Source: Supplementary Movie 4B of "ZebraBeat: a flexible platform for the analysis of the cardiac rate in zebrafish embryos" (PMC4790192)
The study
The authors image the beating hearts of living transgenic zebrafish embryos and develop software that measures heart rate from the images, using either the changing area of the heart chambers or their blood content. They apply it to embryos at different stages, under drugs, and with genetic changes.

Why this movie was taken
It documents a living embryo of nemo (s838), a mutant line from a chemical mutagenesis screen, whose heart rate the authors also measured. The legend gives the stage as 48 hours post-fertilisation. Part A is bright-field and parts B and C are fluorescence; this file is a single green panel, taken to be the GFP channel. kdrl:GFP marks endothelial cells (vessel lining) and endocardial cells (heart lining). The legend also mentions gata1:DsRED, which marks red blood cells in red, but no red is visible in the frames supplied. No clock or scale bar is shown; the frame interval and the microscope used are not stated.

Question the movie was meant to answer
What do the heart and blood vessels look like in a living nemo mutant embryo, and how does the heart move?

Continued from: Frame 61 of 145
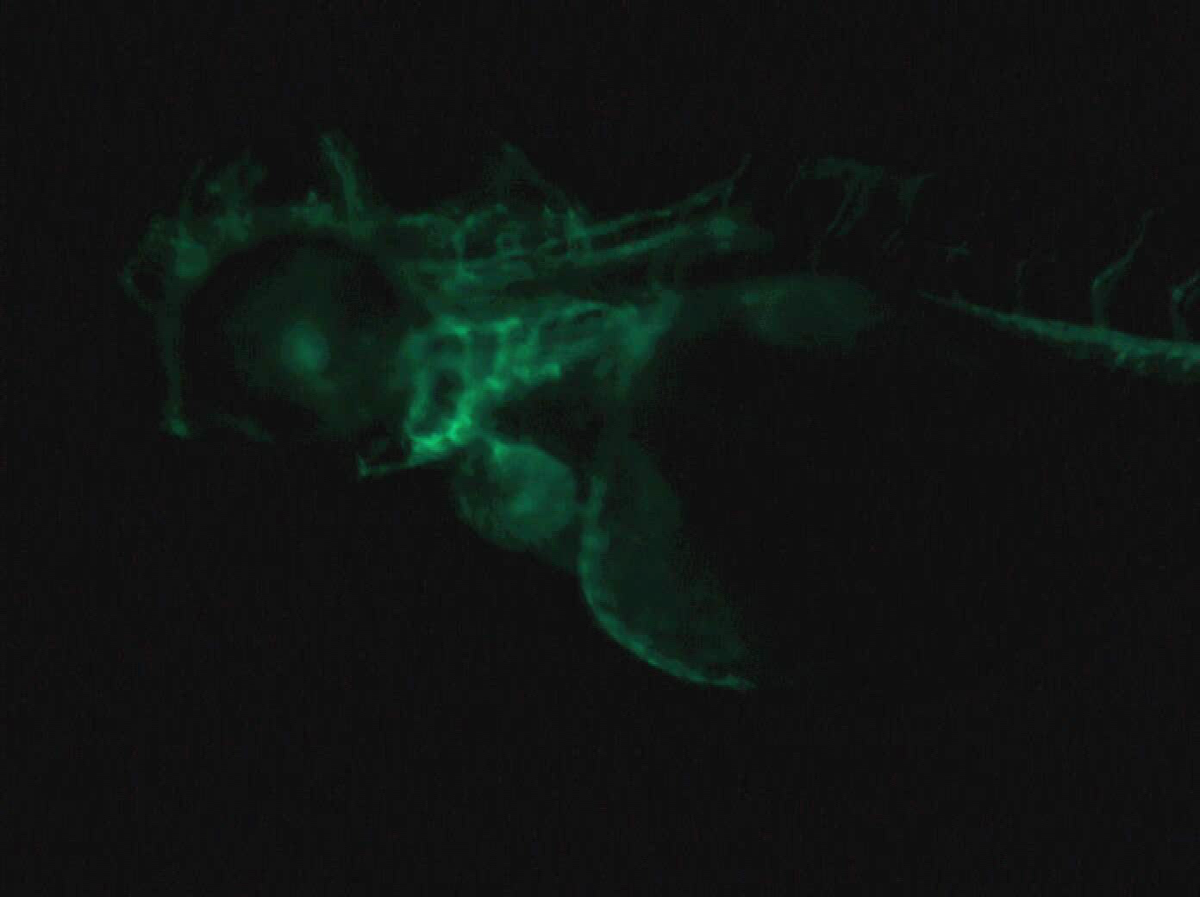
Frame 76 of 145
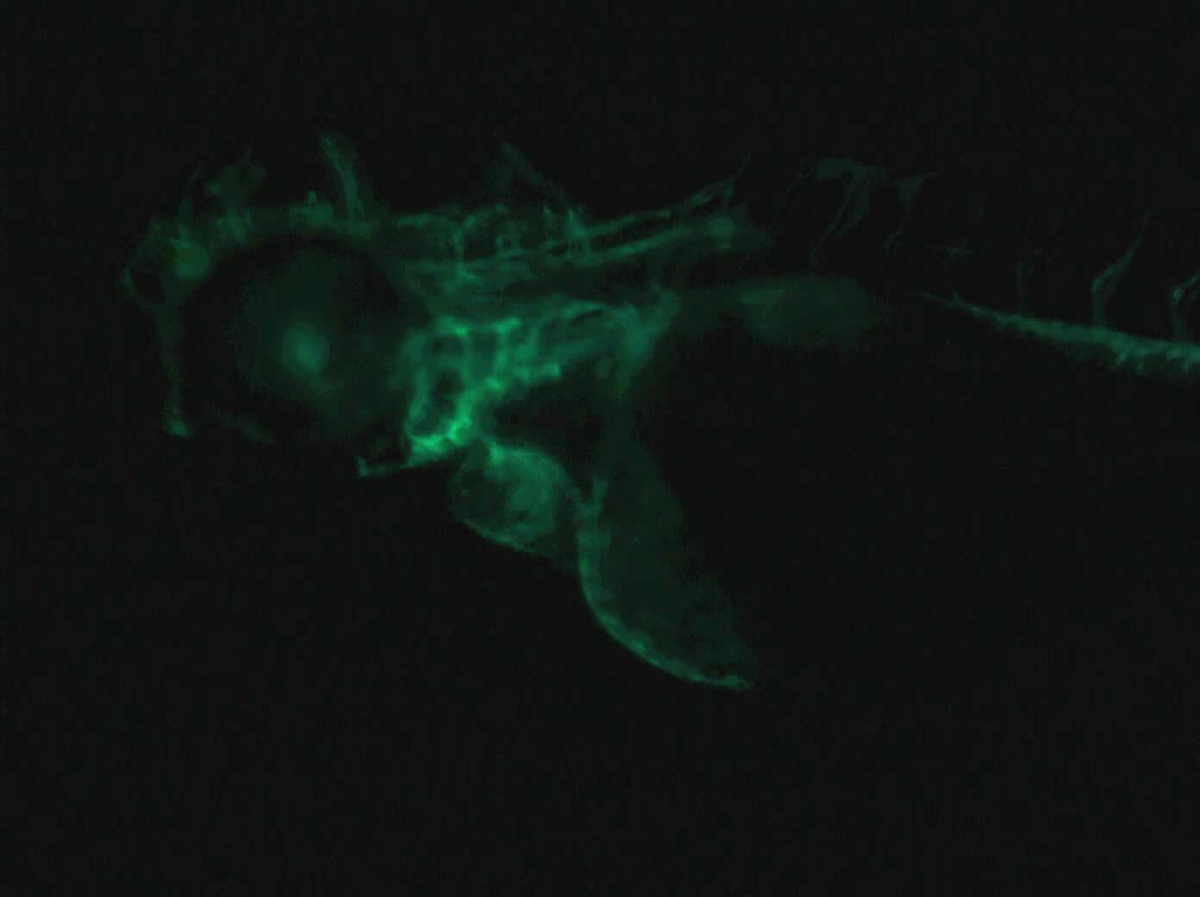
The heart has cycled again and returned to a state with the front chamber expanded and the rear drawn together, close to that of frame 53. The smooth rear oval first gave way to a mottled, partly gathered lining whose attachment at the yolk margin was pulled into a V. The front then opened, the lining swelled back toward the yolk, and now it has drawn away again while the front is wide and dim. These reversals show repeated relaxation and shortening of the unlabelled muscle.

The kdrl:GFP lining curves around the dim front space, with dense endocardium behind and a thin, patchy rim below. That continuity favours a chamber lumen, most likely ventricular given the nearby outflow link, and probably filled. The dim wedge between the heart and yolk is more likely pericardial cavity, though thin atrial wall cannot be excluded. Four successive images make up this stretch, so shapes are sampled rather than followed, and overlapping chambers leave their identities uncertain.

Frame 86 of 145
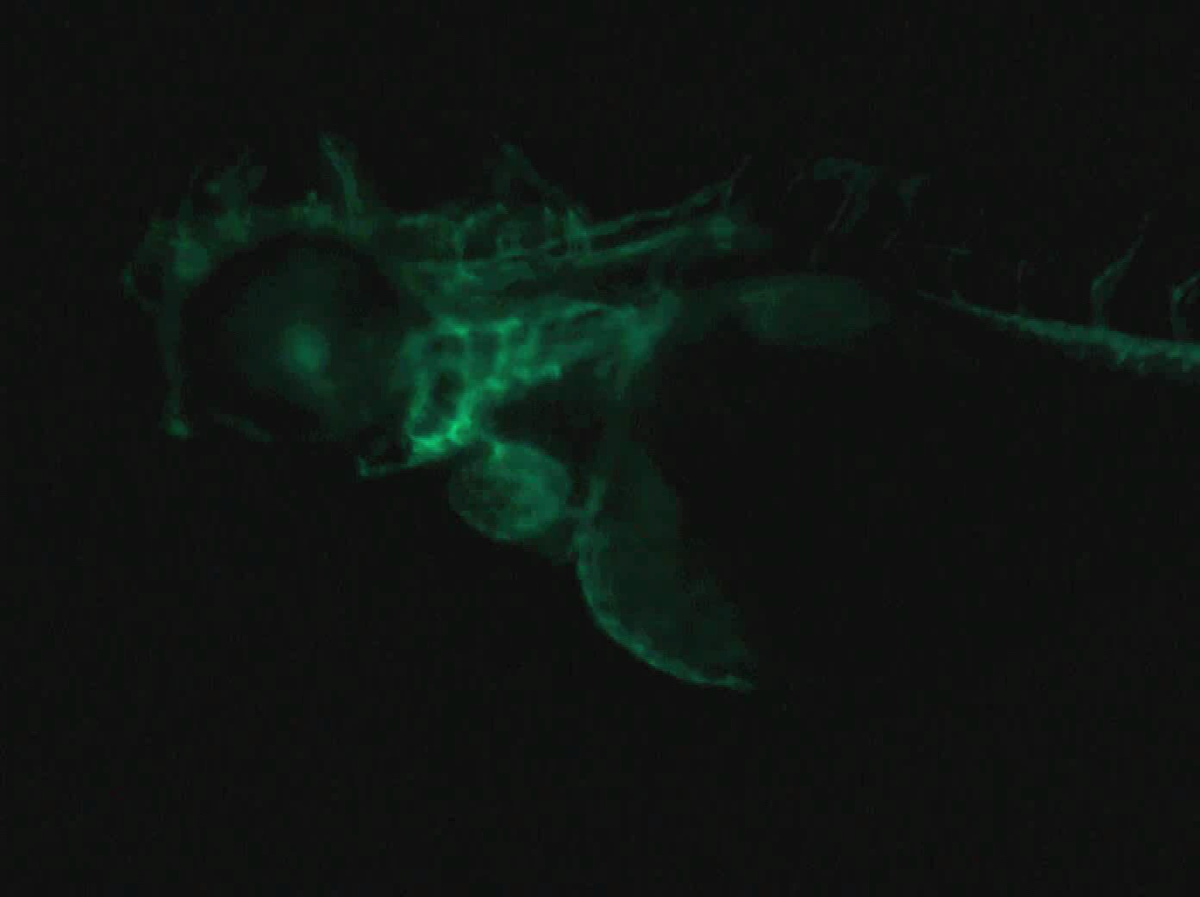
The heart's rear chamber has probably shortened while the front one stayed broad. In the view between, the endocardium formed a dense rear oval near the yolk margin, with a bright patch inside, a darker front and a thin lower rim running back toward the yolk. Now the rear lining has pulled clear of the yolk, leaving a thin, level bridge to the probable venous inflow, and the front is mottled with a rounder lower edge. Contraction of an atrium toward an already open ventricle fits this, but the shift could also include rotation of the whole heart.

The straight lower rim has given way to the rounded outline, so it moves with the heart and is more likely stretched endocardium than pericardial wall. The front is not drawn into the small, dense form of frame 49, so this is a different phase of the beat. Endothelium elsewhere stays still, and blood transfer remains inferred from shape.

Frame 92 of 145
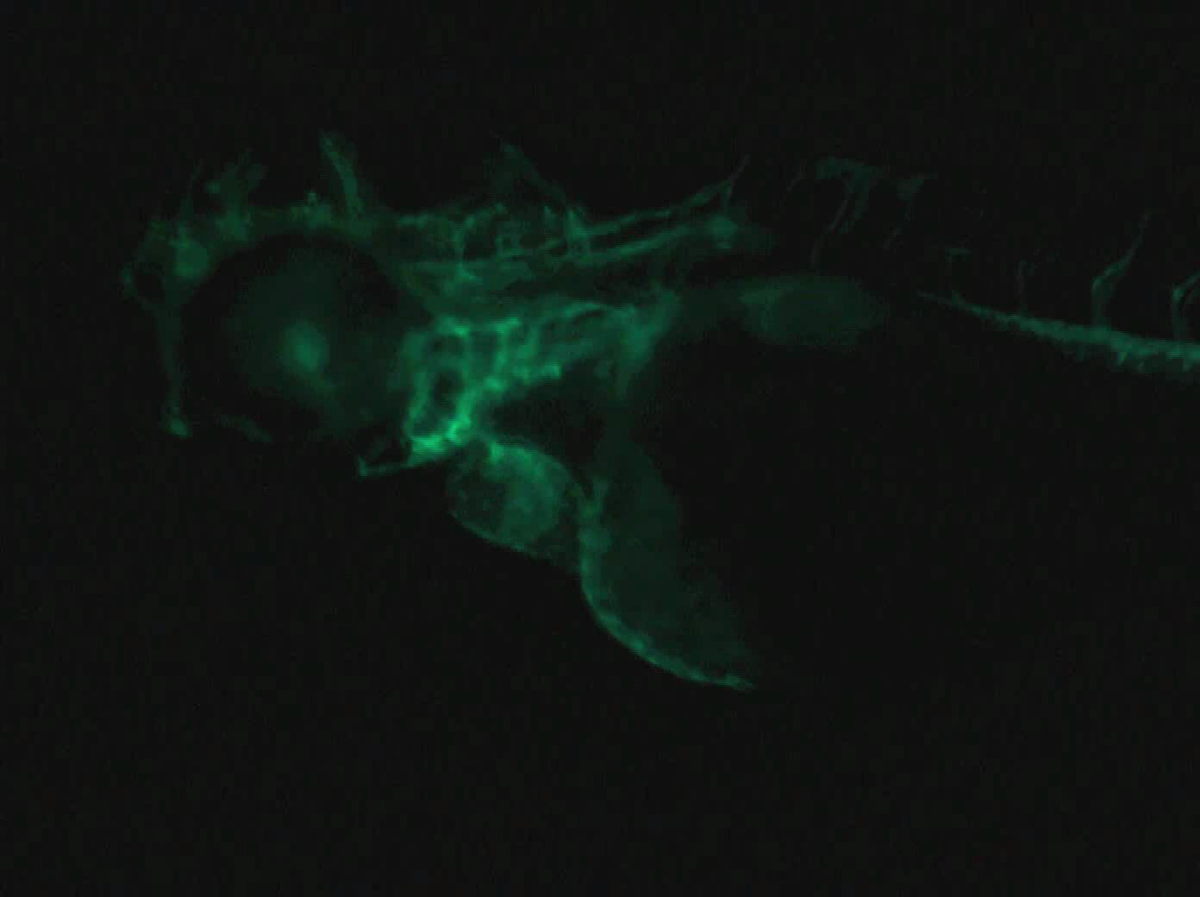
The heart's front chamber has probably filled further while the rear lining changed shape behind it. The low front edge has moved outward and the front has become dimmer, as expected if ventricular endocardium is stretched over a larger lumen. The dense lining now forms an arc from the outflow link toward the yolk margin, with a broad paler area beneath that may be refilling atrium or pericardial cavity. The bridge at the yolk margin has become an oblique strand.

The straight lower rim has returned with this expansion. It runs past the chamber to the yolk, and a faint edge already lay along its rear part at frame 86. The simplest reading is two layers: stretched chamber lining pressed against the pericardial wall in front, and the wall alone, catching scattered light, toward the yolk. Only one new image separates this state from frame 86, so neither a delay between chambers nor a contraction speed can be read.

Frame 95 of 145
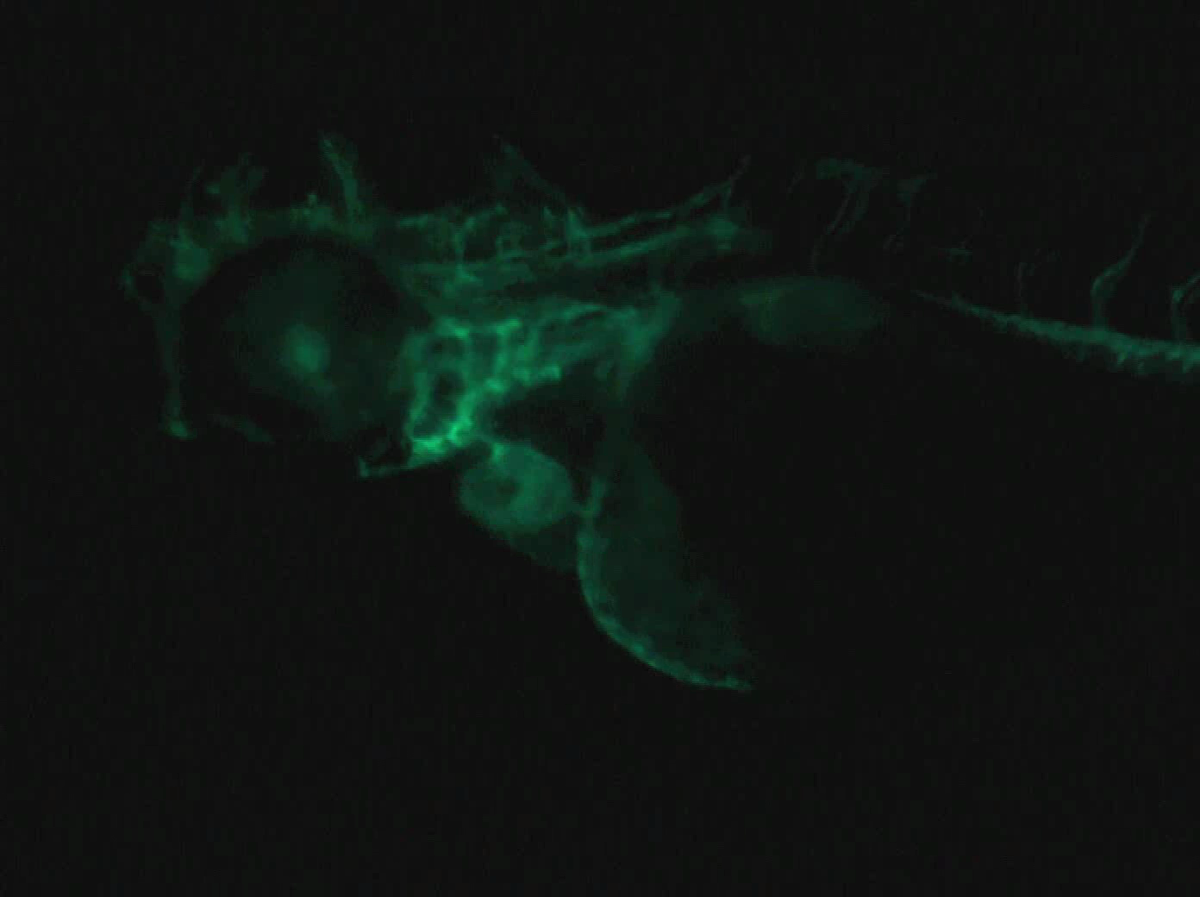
The heart's front chamber has probably contracted. Its endocardium has left the low front edge and become a compact, dense ring around a small dim pocket, probably the remaining ventricular lumen. The labelled edge has moved in by more than a quarter and the kdrl:GFP signal there has risen by about two-fifths, as expected when a thin lining is gathered over a shrinking chamber. A thin bridge to the probable venous inflow remains at the yolk margin. The shape repeats that of frame 49, which supports a recurring phase of the beat; missed beats and an unknown frame interval still rule out a rate.

The ring has lifted clear of the lower rear, yet a faint edge still runs below it to the yolk, enclosing dim haze. That favours a pericardial wall around the heart, with the sharper rim at frame 92 probably including chamber lining pressed against it. Ventricular ejection remains inferred from shape.

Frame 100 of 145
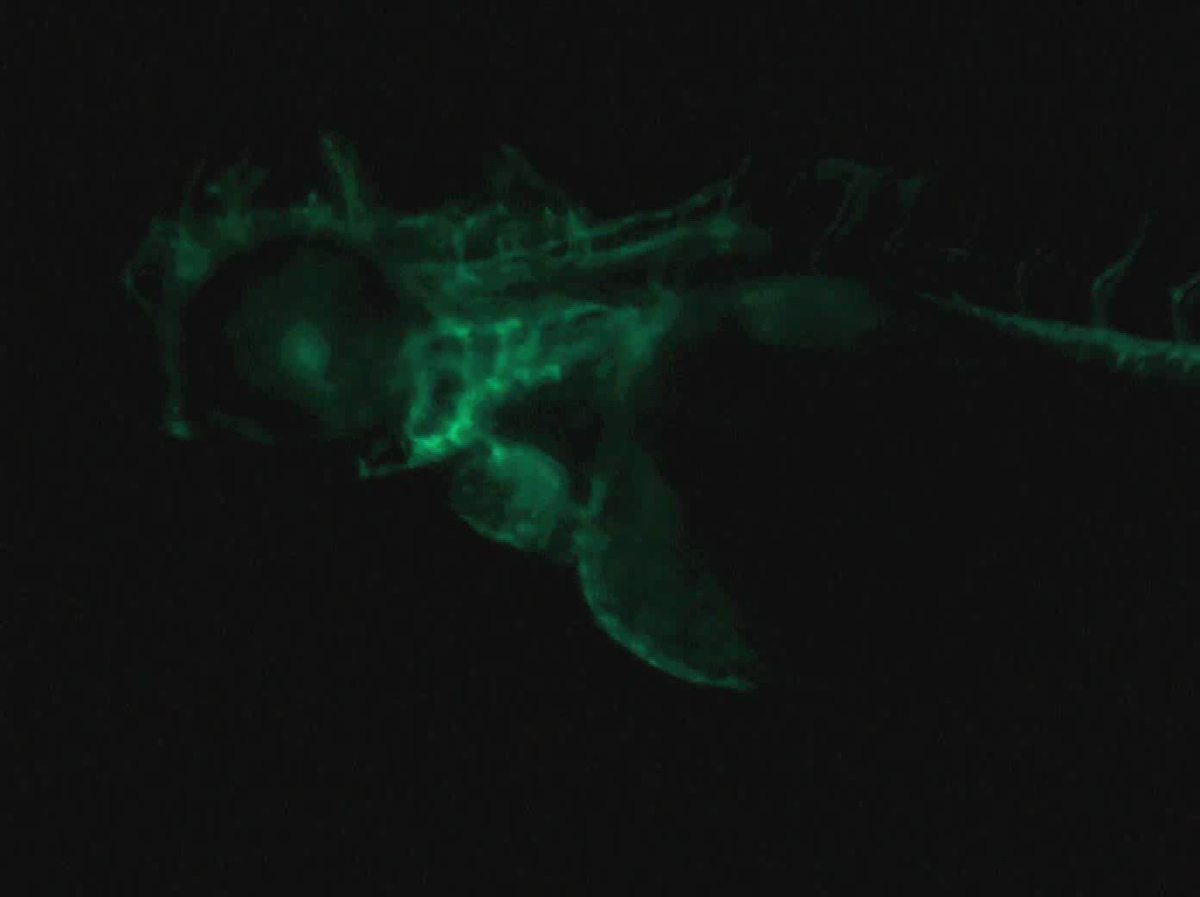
The heart's front chamber has probably relaxed and reopened. The compact ring of frame 95 has given way to a broad, dim front space whose labelled edge has moved back out by nearly a third, while the denser endocardium is now a band beneath the outflow link and along the rear. An expanding ventricle with a thinning lining would produce this. Similar reopening followed the contracted state of frame 49, so it supports a repeating cycle, though it still gives no rate.

The front carries mottled kdrl:GFP signal and a patchy lower rim that the ring did not show, probably endocardium spreading toward the pericardial wall. The inflow bridge and a narrow gap beside the yolk persist, so the rear chamber has not swelled back against the yolk; it may be shortening as the front fills. Overlap or rotation could mimic part of this, and entry of blood remains unproven.

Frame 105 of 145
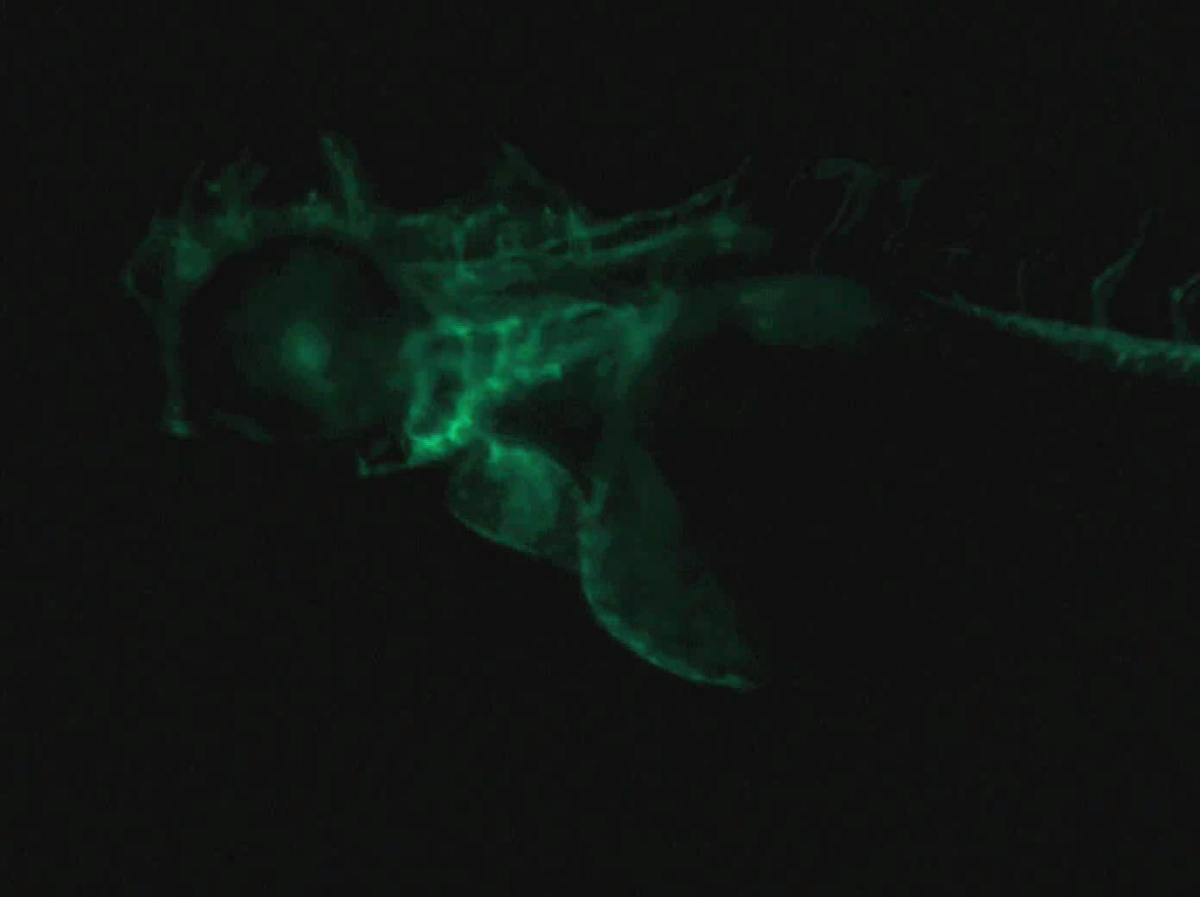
The heart's front chamber has probably stayed full while its rear chamber began to refill. The front space remains as broad and dim as at frame 100, and its low edge has if anything moved slightly outward, so there is no sign that the ventricle has emptied between these two views. The dense endocardium is now a narrower band curving down from the outflow link. Behind it, the notch beside the yolk has become a pale wedge, bounded above by a thin kdrl:GFP edge running straight to the probable venous inflow. That edge could be the wall of a thinly lined, relaxing atrium, although a stretched inflow strand would look similar.

The patchy lower rim has become smooth and straight, as at frame 92, and the mottling within the front has faded. Endocardium drawn thin against the pericardial wall as the chamber reaches its fullest size would explain both. Blood movement remains untested.

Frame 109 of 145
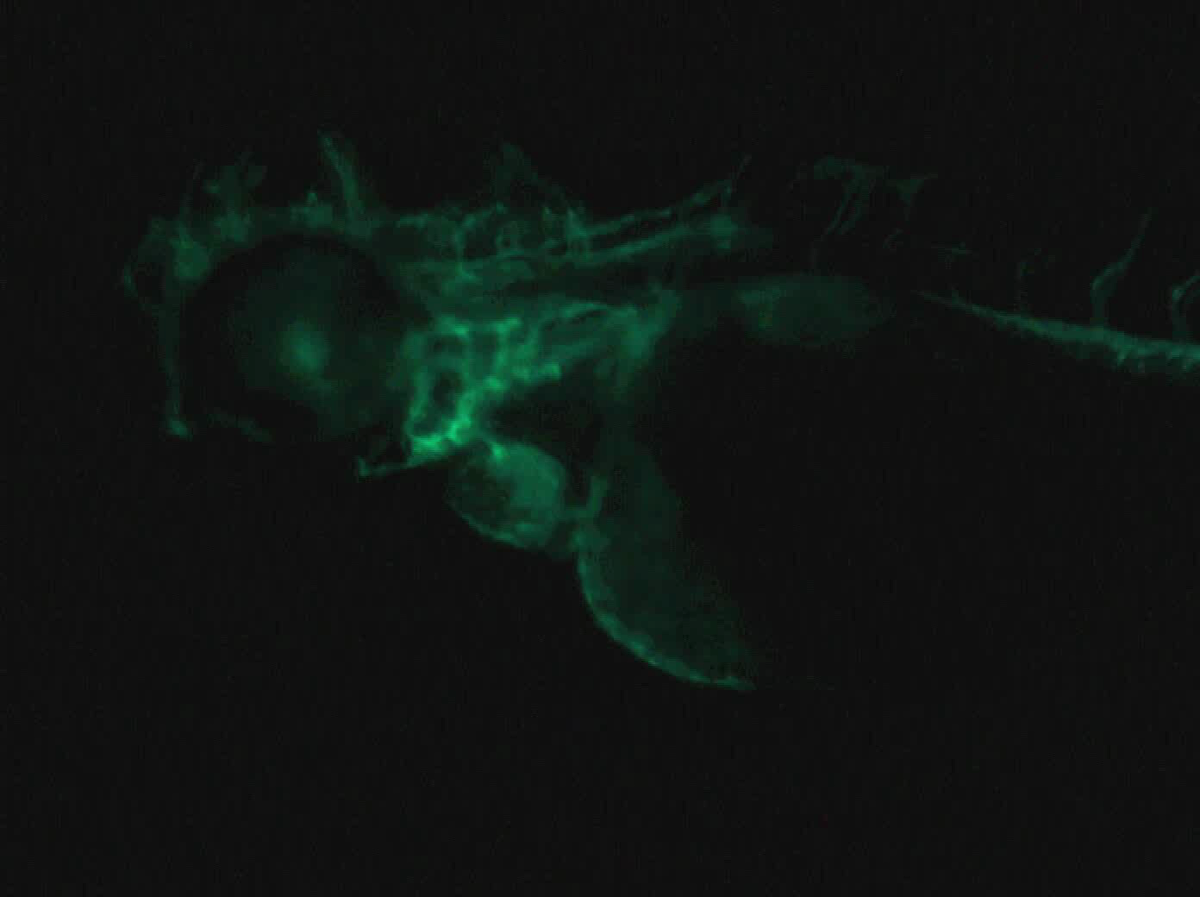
The heart has probably made another atrial stroke, since its rear lining has drawn in while the front chamber stays broad. The thinly labelled wedge beside the yolk has collapsed into an open notch, and the straight edge above it has become a short bridge to the probable venous inflow. An atrial wall drawn in by its muscle explains this better than the stretched inflow strand I considered at frame 105.

The dense endocardium below the outflow link has broadened, mottled kdrl:GFP has returned to the front, and the lower rim is rounder and patchy again. The state closely matches frame 100, two images earlier. The front has hardly changed size since frame 105, so this view does not by itself show the ventricle receiving blood. A contraction that fell between the two images could have been missed, and blood transfer remains inferred.

